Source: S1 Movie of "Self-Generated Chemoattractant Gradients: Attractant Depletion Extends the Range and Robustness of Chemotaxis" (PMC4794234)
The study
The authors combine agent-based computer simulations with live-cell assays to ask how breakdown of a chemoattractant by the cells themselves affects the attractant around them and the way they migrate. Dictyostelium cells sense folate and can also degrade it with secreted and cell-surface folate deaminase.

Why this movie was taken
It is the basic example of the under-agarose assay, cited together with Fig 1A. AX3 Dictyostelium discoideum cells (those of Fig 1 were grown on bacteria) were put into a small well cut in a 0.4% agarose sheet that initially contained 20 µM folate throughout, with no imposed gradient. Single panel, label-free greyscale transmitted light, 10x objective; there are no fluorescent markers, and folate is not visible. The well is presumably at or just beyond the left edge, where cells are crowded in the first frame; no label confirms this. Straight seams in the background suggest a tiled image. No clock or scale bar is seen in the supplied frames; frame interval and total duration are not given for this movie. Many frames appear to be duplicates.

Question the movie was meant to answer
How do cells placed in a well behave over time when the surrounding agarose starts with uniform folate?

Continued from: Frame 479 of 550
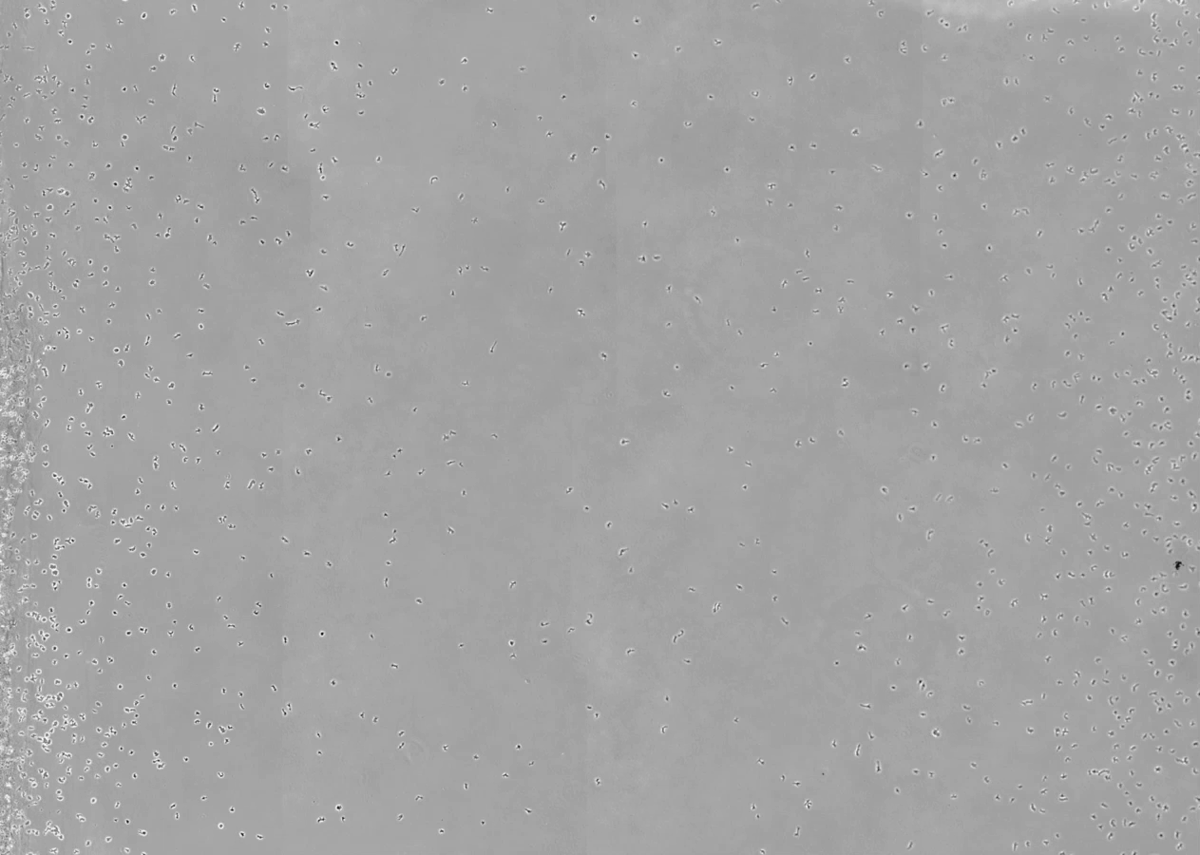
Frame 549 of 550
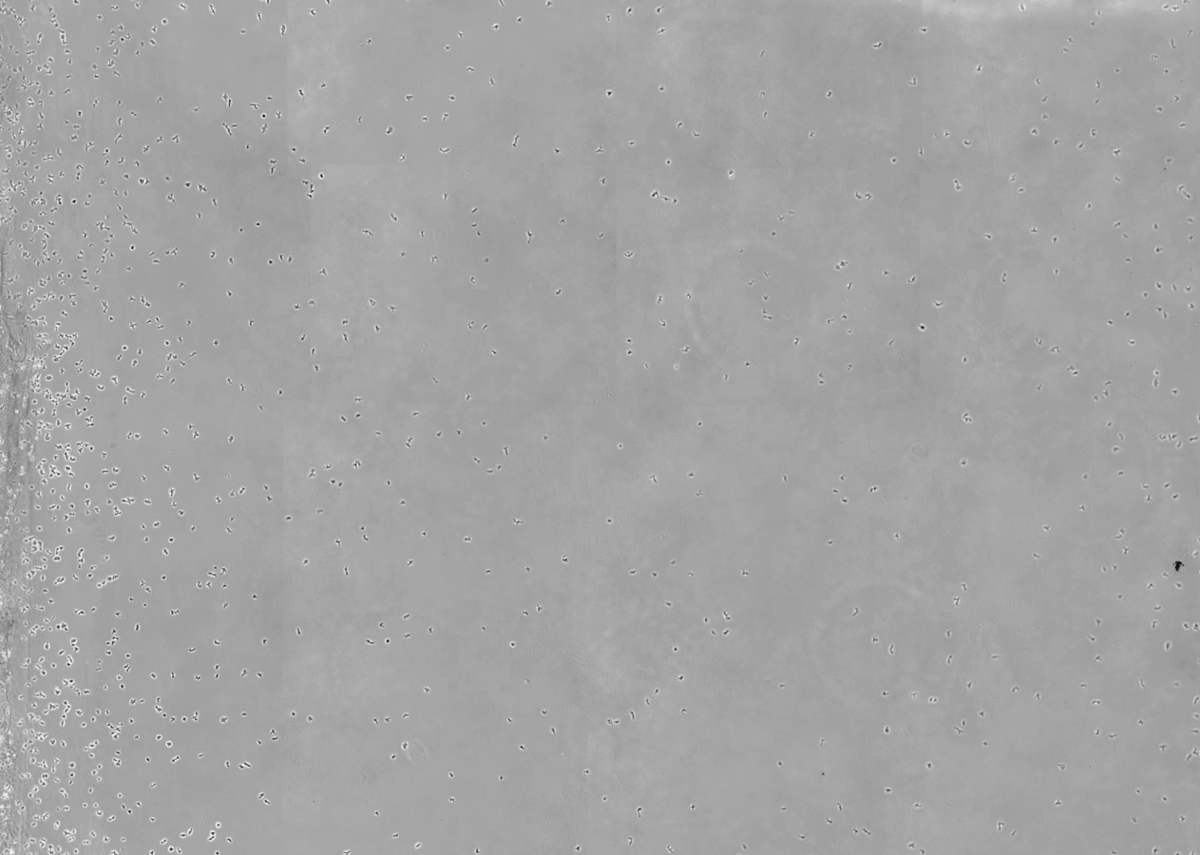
The wave has now almost entirely left the imaged gel. Only its loose rear and stragglers remain where the dense zone was, so the drop in cell number there reflects departure from view, and whether the wave keeps its pace beyond is unknown. The last cells of that rear still head mostly outward.

The amoebae left behind in the middle gel remain as motile as cells in the wave, yet they show only a slight outward bias and make little collective progress. This favours lost direction, probably because the folate around them is largely degraded. Near the well, cells are slower and continue to accumulate, most crowded beside the edge and falling gradually in number outward, the pattern expected from mostly unguided spreading of cells that are still emerging or dividing. Crowding alone therefore does not start a second wave; probably fresh folate is needed too.

One population has thus divided into a guided wave and a poorly guided remainder, although the gel began uniform. This supports a self-made folate gradient, but proof would need folate measurements, or tests with no folate or with an attractant the cells cannot degrade.

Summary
Dictyostelium amoebae sense folate and also destroy it with deaminase, so a crowd can probably turn uniform folate into a gradient rising away from itself. No clock is shown, so times are frame numbers. At frame 1 the cells are concentrated at the presumed well edge, with a sparse fringe under the agarose. By frame 65 they have spread outward as a broad band whose margin is gaining speed. By frame 129 a second density peak lies just behind the margin, apart from the crowd at the source, and by 199 this wave is separating from the cells left behind. It narrows from its rear until about 269, then advances through 339 and 409 with steady pace, spacing and shape, slowly shedding stragglers. Its margin leaves view by 479, and only its rear remains at 549. Stragglers in the middle gel crawl almost as fast as wave cells but with little direction; those near the well are slower, grow more numerous late on and form no second wave. Probably the front renews its gradient by degrading folate as it meets it, while the remainder sit in depleted gel.

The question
Cells leaving the well split into two groups: a coherent outward wave and a scattered remainder that makes little collective progress. The movie answers this descriptive question clearly. Frame 1 shows the source, 129 the forward density peak, 269 and 409 the travelling wave with sparse gel behind it, and 549 the remainder. The margin speeds up and then holds its pace, and nearly every cell in the leading rows heads outward, which argues against purely random spreading. The movie answers the cause only partly. A self-made folate gradient fits best, but folate is unseen and there is no folate-free or non-degradable control. A secreted repellent or another depleted cue remains possible; in other work, cells of this species that use up oxygen also send out a dense band at constant speed (PMC8378850). The wave's fate beyond the field is unknown.

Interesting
1. The wave loses about a tenth of its leading cells (frames 199–409) yet keeps its pace and shape. Fewer cells may still clear enough folate, or division may replace some losses; in a similar assay, division added relatively few cells (PMC5095226). The slow loss is clear; the cause is uncertain. Track divisions and losses, and vary starting cell number or deaminase activity.

2. The margin is smooth to about a cell length, but its overall slant persists (129–409). Diffusion may blend neighbouring depletion zones and cells that get ahead may lose guidance, yet this levels nothing across the whole line. The lasting slant is clear; short-range smoothing is a guess. Start from notched wells of different widths and test which dents fill in, with normal and reduced deaminase.

3. Cells near the well move about half as fast as wave cells and increase in number after the wave leaves (409–549), while middle-gel stragglers stay fast but poorly directed. Depletion probably explains the lost direction, but the slowness near the well may reflect crowding or a different cell state. Move both kinds of straggler and wave cells into fresh folate gel: equal responses would favour depletion over lasting cell differences. Lineage tracking would separate division from continued emergence.

